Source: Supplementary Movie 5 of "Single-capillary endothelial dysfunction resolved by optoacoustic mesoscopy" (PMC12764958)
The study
The authors use fast raster-scan optoacoustic mesoscopy (fRSOM), a label-free method in which 532 nm laser pulses generate ultrasound in tissue, to study small-vessel function in human skin during a cuff occlusion test.

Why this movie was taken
It shows the fast line-scan mode on the forearm of a healthy volunteer (male, 34 years, according to the text). An upper-arm cuff is left deflated (baseline), inflated above systolic pressure, then deflated; the stated protocol is 2, 5 and 3 min, but the plotted time axis runs to 12 min. Left: cross-section of skin, surface towards the top, 4 mm wide; brighter red-yellow means stronger optoacoustic signal, from blood in vessels and melanin in the epidermis. The printed axis names seem swapped: vertical should be depth, horizontal scanning distance. Below the epidermis lie the subpapillary, then the reticular dermis; they are not labelled. Right: vessel density (from image intensity) against time in minutes, with the cuff phase printed above; axis ranges rescale. Imaging rate is given as 1 to 2 frames per second; the movie is sped up.

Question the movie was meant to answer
Does the signal from skin vessels change over the cuff test, and if so when and at which depths?

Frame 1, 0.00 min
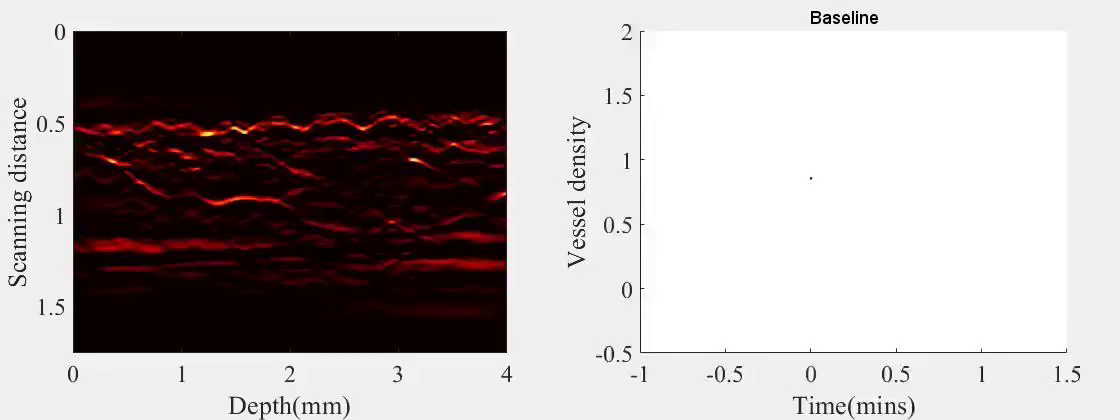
Forearm skin is perfused at rest here, with the cuff deflated, and red cells filling its vessels supply most of the signal in the dermis. Haemoglobin absorbs strongly at 532 nm, where its oxygenated and deoxygenated forms absorb almost equally, so the signal should follow blood content more than oxygen saturation or flow speed.

The epidermis forms the thin, undulating uppermost layer, its signal probably from melanin in basal cells that follow the ridges. Just beneath it, short segments fit subpapillary plexus vessels cut by the scan plane. Longer vessels slope down into the reticular dermis, one running lengthwise within the section about 0.4 mm below the epidermis, and probably link superficial and deeper networks. The broad, flat bands deepest down are less likely to be vessels: in the study's unreconstructed recording of the same section they lie flat instead of forming the arcs that the vessels make, as acoustic reverberation would.

Normally, arteriolar smooth muscle sets inflow to the capillary loops, and venules drain them. Suprasystolic cuff pressure should stop both inflow and outflow. In other studies, ischaemic skin arterioles then dilate through metabolic, myogenic, endothelial and sensory-nerve signals, so release brings reactive hyperaemia. The test probes that reserve.

Vessel density starts near 0.856. This single point gives a resting reference, but cannot yet show the spontaneous variation from vasomotion or movement.

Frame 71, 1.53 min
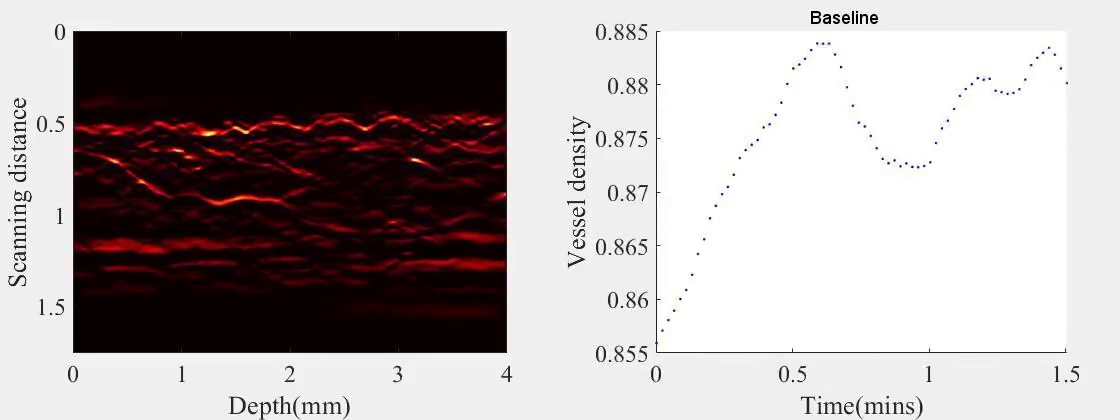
The resting skin's blood content wavers by a few percent with the cuff still deflated. Vessel density climbs from about 0.856 to 0.884 by 0.6 min, falls to 0.872 near 0.95 min, then recovers unevenly to about 0.88. The larger maxima lie roughly 35 to 50 s apart, a pace within the 0.021–0.052 Hz band that other studies assign to sympathetic nerve control of arteriolar muscle (PMC12894106). Such tone changes could let more or less blood into the capillaries and venules, but one or two cycles cannot establish a rhythm.

The initial rise could equally be settling of the arm or probe, because the epidermis, whose melanin should be constant, brightens by about 5% along with the sloping and lengthwise vessels. After 0.6 min the subpapillary vessels dip by several percent and recover roughly with the trace, as do fine oblique vessels of the upper dermis, whereas the epidermis and the deepest bands do not. This favours a small change in superficial blood content, although it is hardly larger than flicker. A cuff effect will need to exceed this roughly 3% baseline range.

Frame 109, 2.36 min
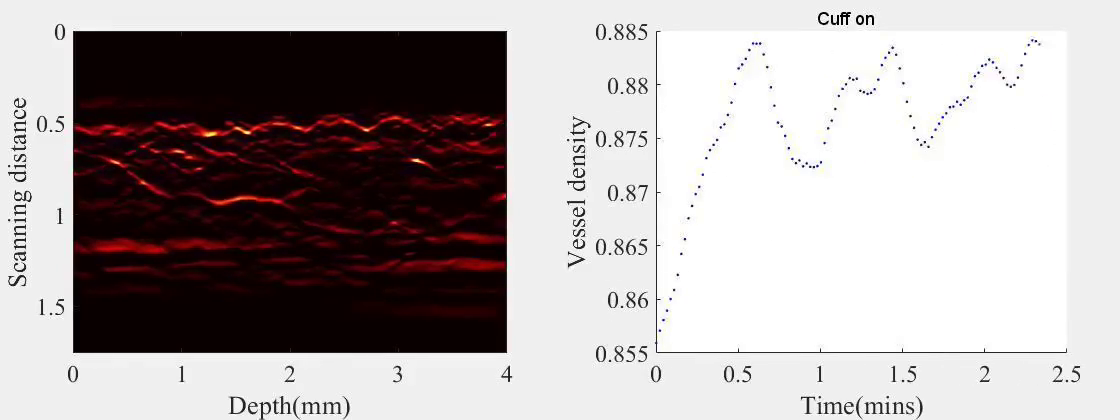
The skin's vessels hold on to their blood through the first 20 s or so of cuff inflation. Vessel density fell to about 0.874 near 1.65 min and was already climbing before "Cuff on" appeared near 2.05 min. It has since dipped only to 0.880 and reached 0.884, barely matching the baseline peak. The displayed dermis dims by roughly 5 to 15% as the cuff goes on, but the epidermis dims by about 5% with it, so part of this is probably coupling or display scaling and no clear emptying can be read from it.

A steady density need not mean blood is still flowing. A suprasystolic cuff should close artery and vein together, trapping red cells that still absorb while stationary. Inflation may also have blocked the veins briefly before the arteries, adding a little blood, but a rise that began earlier cannot be credited to the cuff.

The second baseline trough, about 40 s after the first, strengthens the case for spontaneous variation, perhaps vasomotion. The earlier 35 to 50 s spacing was too tidy, though: the maxima at 1.2 and 1.45 min are only about 15 s apart.

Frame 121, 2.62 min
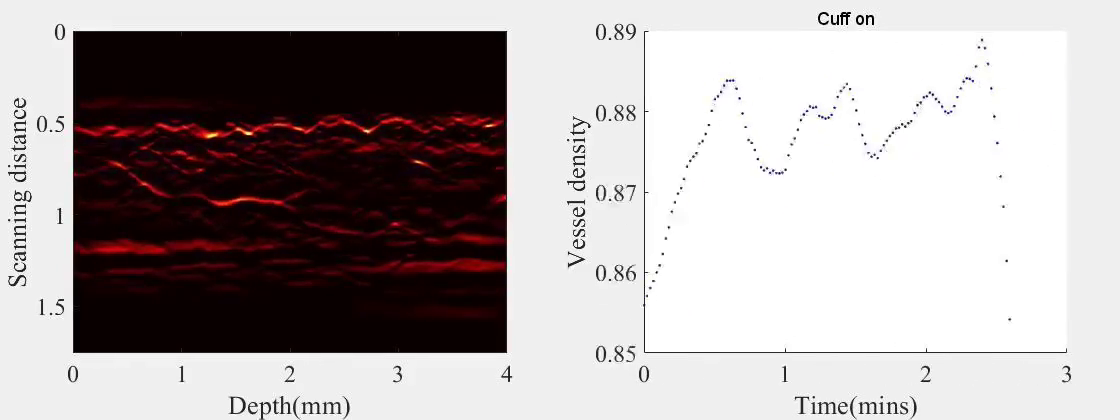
The skin's small vessels are now losing blood, the first change that clearly departs from rest. Vessel density rises briefly to 0.889 near 2.4 min, then drops to 0.854 in about 12 s and is still accelerating. That is below the starting value and roughly four times faster than the baseline falls, so vasomotion alone is an unlikely cause.

The subpapillary and fine oblique vessels of the upper dermis fade most, by roughly 15 to 30% within 20 s, and the sloping vessel follows. Its lengthwise segment has lost only about 5%, and the deep bands and the epidermis persist, which argues against a general loss of laser light or acoustic coupling. The whole section does shift as the fall begins, about 5 µm away from the detector and 10 to 20 µm sideways, so displacement may contribute.

No vessel brightens during the short rise, so venous congestion cannot be claimed for it. Once inflow stops, small vessels probably recoil and empty into larger forearm veins below the cuff, perhaps helped by arteriolar constriction. In another study, hand veins widened by about 10% during suprasystolic occlusion (PMC12420749). The full trapping of red cells I suggested earlier now looks wrong: blood can still redistribute within the occluded arm.

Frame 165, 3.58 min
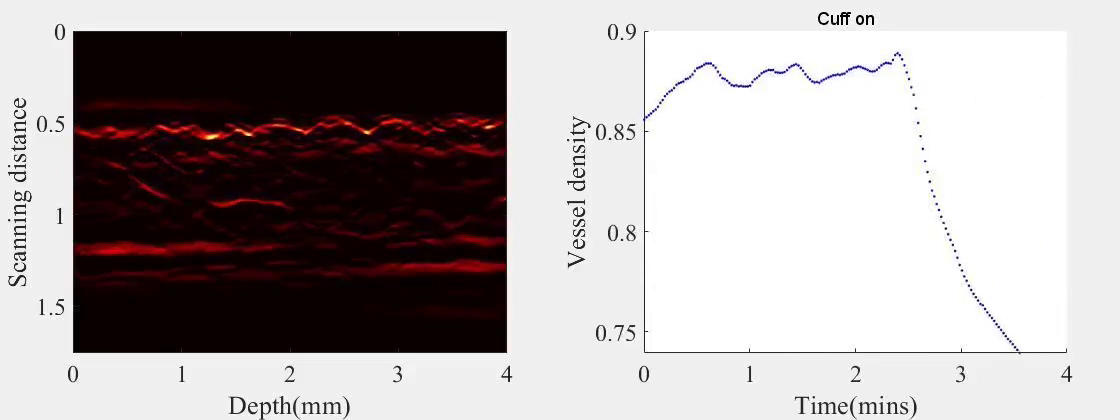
The occluded skin keeps losing blood, quickly at first and then more slowly. Vessel density falls from 0.854 to about 0.74, some 17% below its peak. The fall slows from roughly 0.25 per min to 0.13, then to about 0.07 from 3.1 min onward, with no plateau yet. The fast phase probably reflects elastic recoil of small vessels once inflow stops, and the slow phase continued drainage into compliant veins as pressures equalise. Ischaemic arterioles may already be relaxing, but without inflow they cannot refill the skin.

Loss now reaches the reticular dermis: the sloping vessel breaks into faint pieces, and its lengthwise segment, which earlier held its signal, loses about 40%. Upper-dermal vessels had already lost most of what they will show by 3 min, so emptying proceeds from superficial to deeper vessels. The epidermis keeps its shape but now lies about 15 µm farther from the detector, and every depth has moved with it. A slight change of scan plane may therefore exaggerate the fading, although thinning in place across many vessels still favours emptying.

The deepest bands hardly change and keep a constant ratio to the epidermis, which fits reverberation better than vessels. If they and melanin count toward the density, it understates small-vessel emptying.

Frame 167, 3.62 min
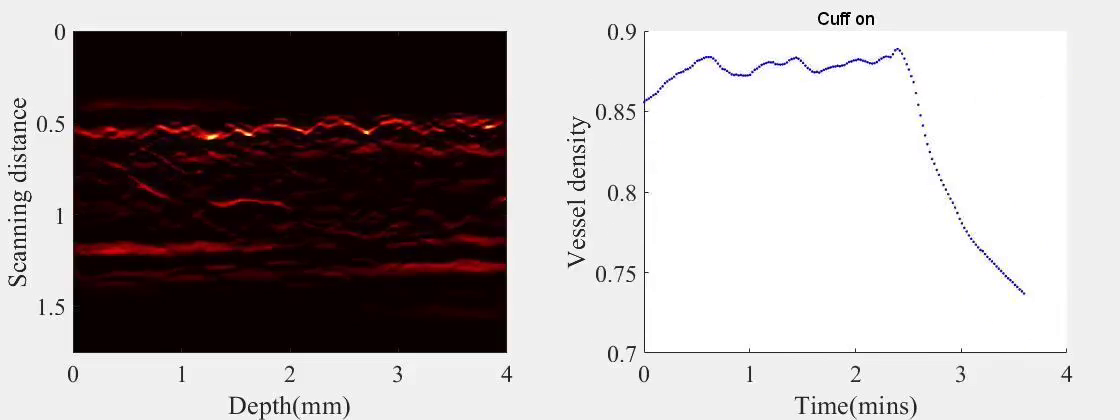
The occluded skin goes on draining slowly, with no new event in these two seconds or so. Vessel density slips from about 0.740 to 0.737, still near 0.07 per min; the curve looks flatter only because its axis now extends down to 0.7. The small vessels have therefore not reached a stable volume, nor have they begun to refill.

No dermal vessel fades or fills beyond frame-to-frame flicker. The sloping vessel's remnants, its lengthwise segment and the deepest bands all stay in place, so the loss is too small and diffuse to assign to one layer over so short a time.

The rate has held almost constant since about 3.2 min, whereas simple recoil toward a nearby equilibrium should keep slowing. Veins below the cuff are probably still yielding and accepting blood, although slow arteriolar or venular constriction could also sustain the loss. This trace cannot separate them.

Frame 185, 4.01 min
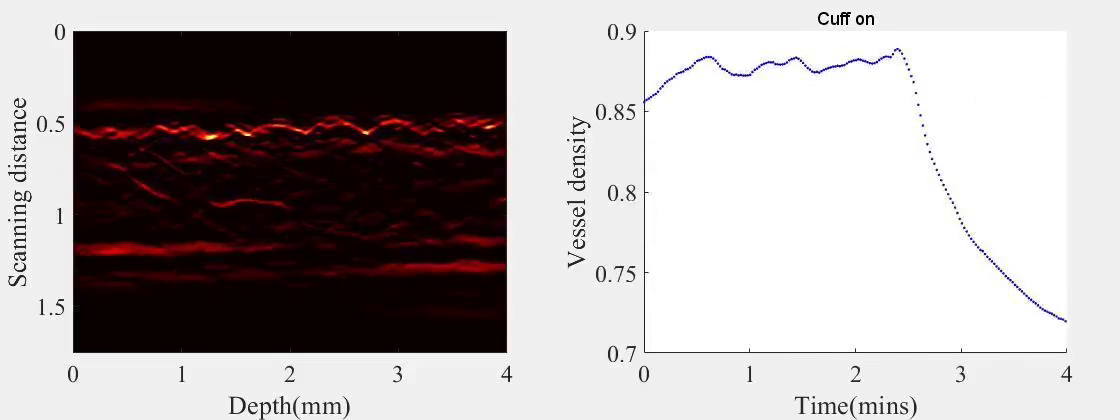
The occluded skin is still losing blood, but the drainage is tapering. Vessel density falls from 0.737 to about 0.72, roughly 19% below its peak, and the rate eases from about 0.055 per min to 0.035–0.04 per min after 3.8 min. This weakens my earlier argument from a near-constant rate: the curve now bends as expected if small vessels are running out of recoil while pressures equalise with the forearm veins. Progressive constriction is not needed to explain it, but is not excluded. Dilating arterioles holding back a little blood could also slow the loss.

The remaining visible fall lies mainly in the reticular dermis: the lengthwise segment and the small vessels around it lose some 12 to 16%, while the subpapillary vessels have levelled off and the fine oblique vessels barely change. The sloping vessel and even a faint oblique vessel in the upper dermis stay traceable, so these vessels are depleted rather than empty. The section holds its position over these seconds, which argues against new tissue movement. About two minutes into occlusion, nothing shows refilling, so any vasodilation is still hidden by the lack of inflow.

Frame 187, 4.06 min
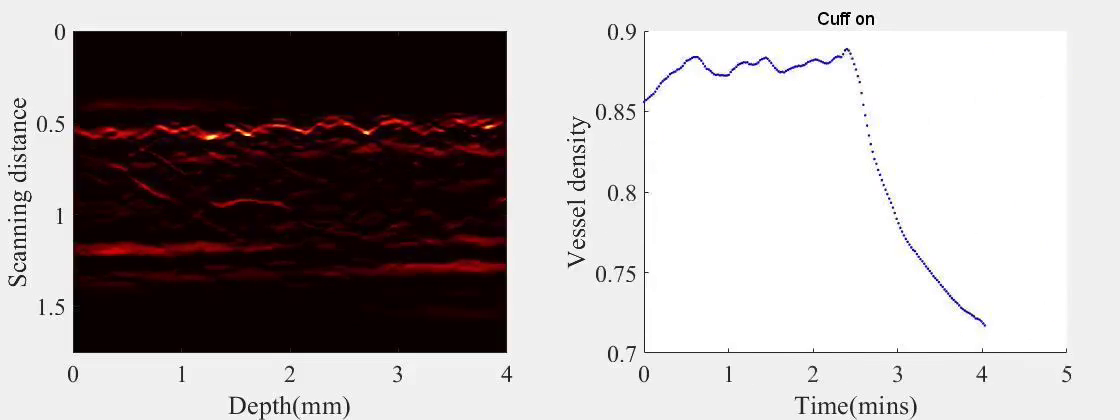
The occluded skin goes on losing a trace of blood, and nothing new happens in these three seconds or so. Vessel density slips from about 0.720 to 0.717. The last few points drop slightly faster than the 0.035–0.04 per min I gave before, though the rescaled time axis also makes the slope look steeper. So few points cannot show that drainage has sped up, but they do show that the tapering is uneven and that the small vessels have not reached a stable volume.

The sloping vessel, its lengthwise segment, the faint oblique vessel and the deepest bands keep their places and contrast, so no layer can be singled out. A small step like this could be a brief change in venous or arteriolar tone, or measurement noise. With the cuff still on, there is no sign of refilling.

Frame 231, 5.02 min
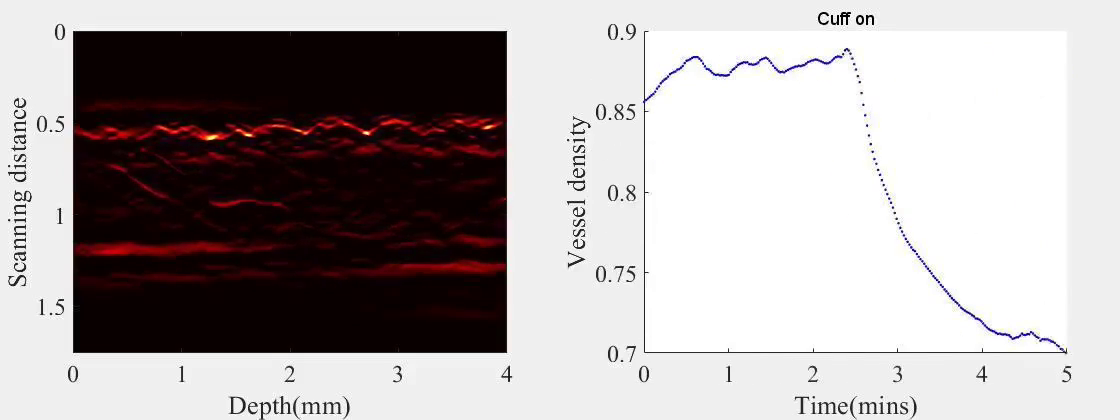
The occluded skin has almost stopped draining, although its blood volume is not yet steady. Vessel density falls to about 0.711 by 4.2 min, hovers between 0.708 and 0.713 until 4.6 min, then slips to 0.70, some 21% below its peak. The pause suggests that small-vessel and forearm venous pressures are nearly equal, leaving little force to move blood. The renewed loss, about 0.045 per min at the end, shows this was not a final plateau; veins may be yielding further or vessel tone changing, but slight movement could contribute.

The brief rise of about 0.004 is smaller than the baseline swings and peaks while a faint flat streak crosses part of the mid-dermis for about 5 s, so it is probably a small disturbance of the recording and not refilling or leakage past the cuff. The sloping dermal vessel loses a few percent more. Its lengthwise segment dims by about a tenth by 4.45 min and regains this by 5 min as total density falls, which could mean local redistribution or a small plane shift. The deepest bands persist. Any arteriolar dilation remains untested until inflow returns.

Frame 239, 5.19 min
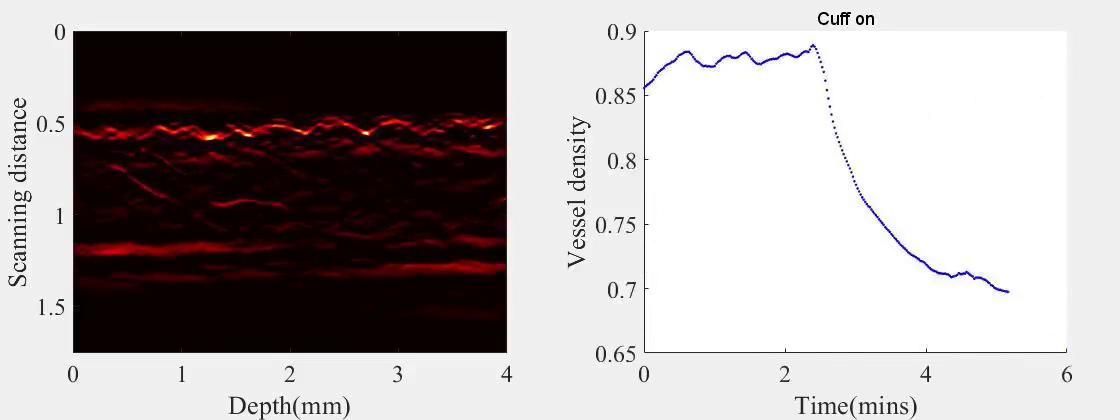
The occluded skin has all but stopped losing blood again: vessel density slips only from 0.700 to about 0.697 in ten seconds. The loss slows from 0.045 to roughly 0.015 per min, a real easing even though the extended density axis also flattens the curve. The renewed drainage in my last note was therefore a short step, not a sustained new phase.

That step, about 0.013 over 25 s, matches the baseline swings in size and pace. Residual changes in arteriolar or venular tone, shifting a little blood toward the forearm veins, could explain it without further venous yielding; slight movement could too.

The sloping vessel, its lengthwise segment and the deepest bands hold their places and contrast, so no layer stands out. About three minutes into occlusion, the small vessels are probably near pressure balance with the veins, depleted but not empty, and nothing is refilling them.

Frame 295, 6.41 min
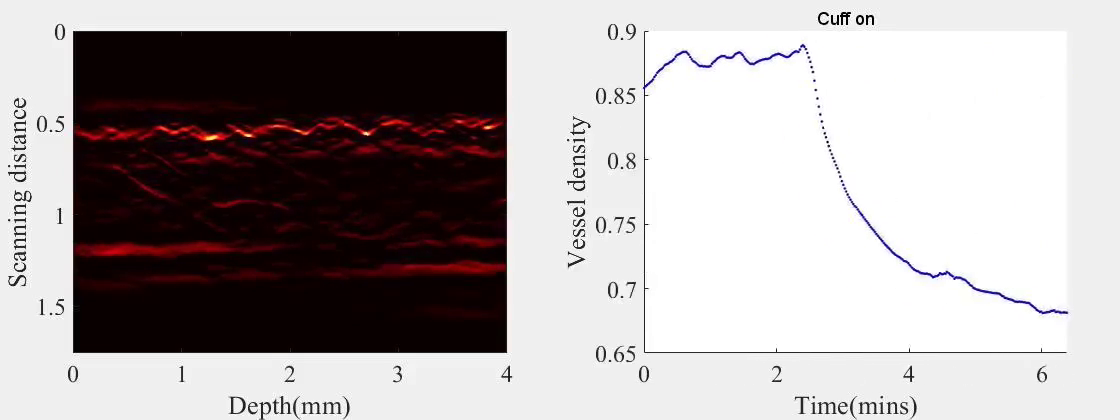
The occluded skin keeps losing a little blood, in small steps separated by pauses. Vessel density holds near 0.696 until about 5.35 min, drops to 0.690 by 5.6 min, pauses, drops again to 0.681 by 6.0 min, then stays level for about 25 s, some 23% below its peak. My last note treated the step before 5 min as a lone event and put the vessels near pressure balance; two more steps show that slow drainage went on, averaging about 0.02 per min.

The steps come roughly 25 to 35 s apart, within the range of the resting swings. Slow changes in vessel tone could be pushing blood toward the forearm veins in pulses, although irregular venous yielding or slight movement could also do this.

The lengthwise reticular vessel loses about a quarter of its signal, reaching its lowest near 6.1 min, while the sloping vessel and the upper-dermal vessels barely change; the deepest bands persist. The late visible loss is therefore deep in location, though the whole section has also crept to about 20 µm from its resting depth and could be leaving the axis of this one vessel. About four minutes into occlusion, the rise of roughly 0.002 after 6.0 min is too small to count as refilling.

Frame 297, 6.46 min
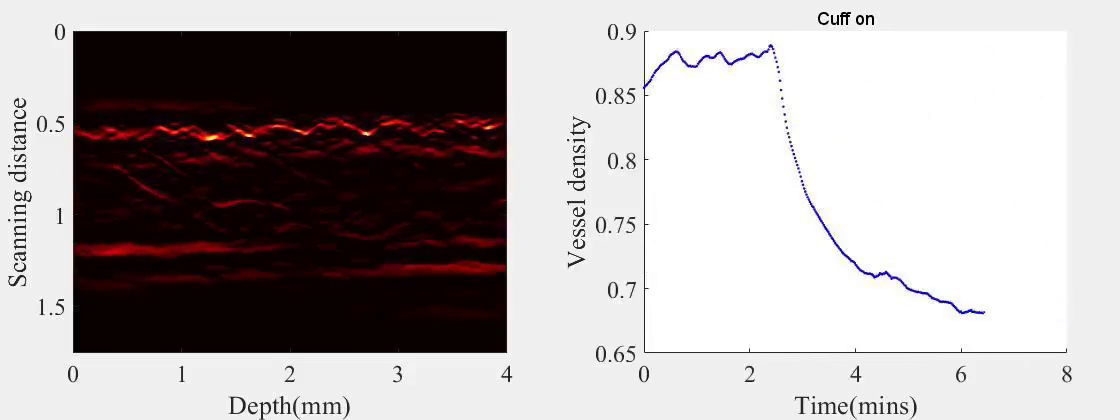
The occluded skin holds its blood volume over these three seconds: vessel density stays at about 0.681, so the pause that began near 6.0 min continues. The time axis now runs to 8 min, which compresses the curve without changing its level. The sloping vessel, its lengthwise segment and the deepest bands keep their places, with only frame-to-frame flicker in contrast.

The pause has now lasted about as long as the earlier ones, each of which ended in another small loss, so it cannot yet be called a stable volume. The vessels are probably close to pressure balance with the forearm veins. Four minutes into occlusion there is no refilling, which fits continued arterial closure; any arteriolar dilation stays hidden until inflow returns.

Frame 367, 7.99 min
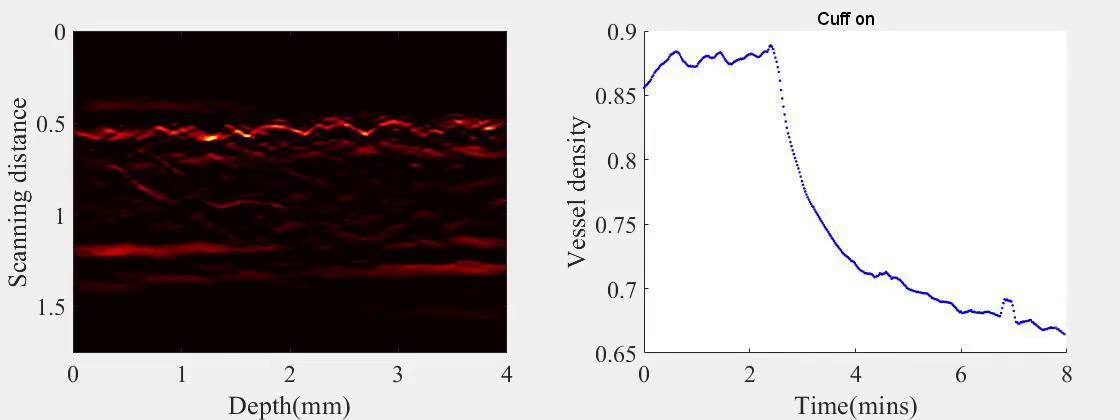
The occluded skin is still losing blood slowly, so the pause after 6.0 min was not a stable volume, and my repeated suggestion of near pressure balance was premature. Vessel density falls from 0.681 to 0.665, about 25% below its peak, again in small steps.

The loss is interrupted near 6.8 min, when density jumps from 0.679 to 0.691 within seconds, stays there for roughly 10 s, then drops to 0.673. During the second half of that plateau a flat streak spans the mid-dermis for about 5 s and vanishes, which no filling vessel would do, so an arm twitch or probe shift is the likeliest cause. The lengthwise segment also brightens by about a quarter between 6.4 and 7.0 min, before and through the jump, and fades again by 7.5 min; other dermal vessels do not follow it. A short leak past the cuff is possible, but lasting inflow should have left more blood behind. Although 7 min is when the stated protocol would release the cuff, the label still reads "Cuff on".

The sloping vessel keeps its low signal, and the lengthwise segment ends at only about a third of its resting strength relative to the epidermis. The deepest bands persist. Reactive hyperaemia has not begun.

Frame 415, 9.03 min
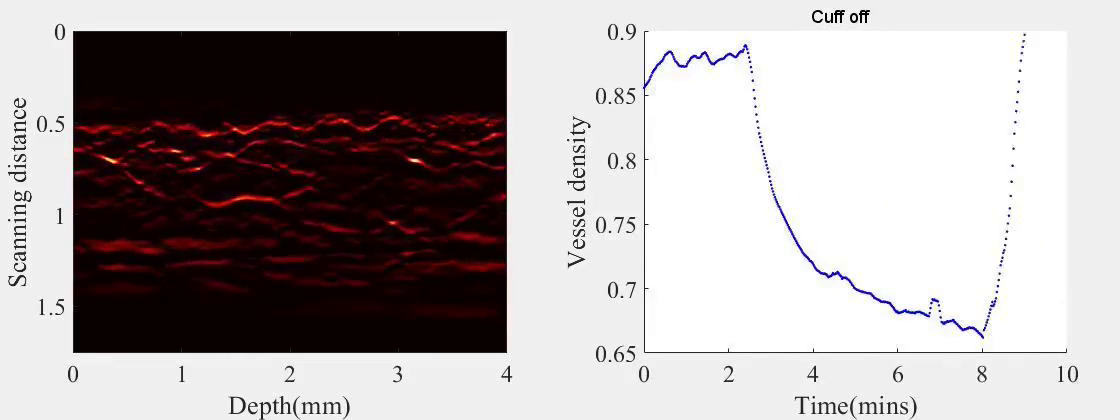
The skin refills beyond its resting blood content, the first direct sign of reactive hyperaemia. Release comes near 8.05 min, after six minutes of occlusion. Vessel density turns up at once from 0.662, but slowly, reaching only 0.69 by 8.33 min. It then accelerates to roughly 0.45 per min and reaches 0.90 by 9.03 min, above the earlier peak of 0.889. The slow start could reflect gradual cuff deflation, or returning flow first filling larger arm vessels; the surge fits restored pressure meeting arterioles dilated during ischaemia.

From about 8.15 to 8.57 min, flat streaks run across the mid-dermis, sink by about 0.1 mm and vanish abruptly while the vessels stay in place. They probably come from the arm or probe moving as the cuff deflates, and they make the early part of the trace unreliable as a measure of blood. Dermal vessels at all depths then regain half of their lost signal between about 8.5 and 8.75 min, the upper oblique ones as early as the reticular ones, so no bottom-up filling order can be claimed. By 9.03 min the sloping vessel nearly joins its lengthwise segment again, along the same course. The section returns toward its resting depth over the same period, so some of the gain may be realignment.

The epidermis and the deepest bands dim together once a subpapillary vessel becomes the brightest structure, which fits display scaling and not a loss of melanin or blood.

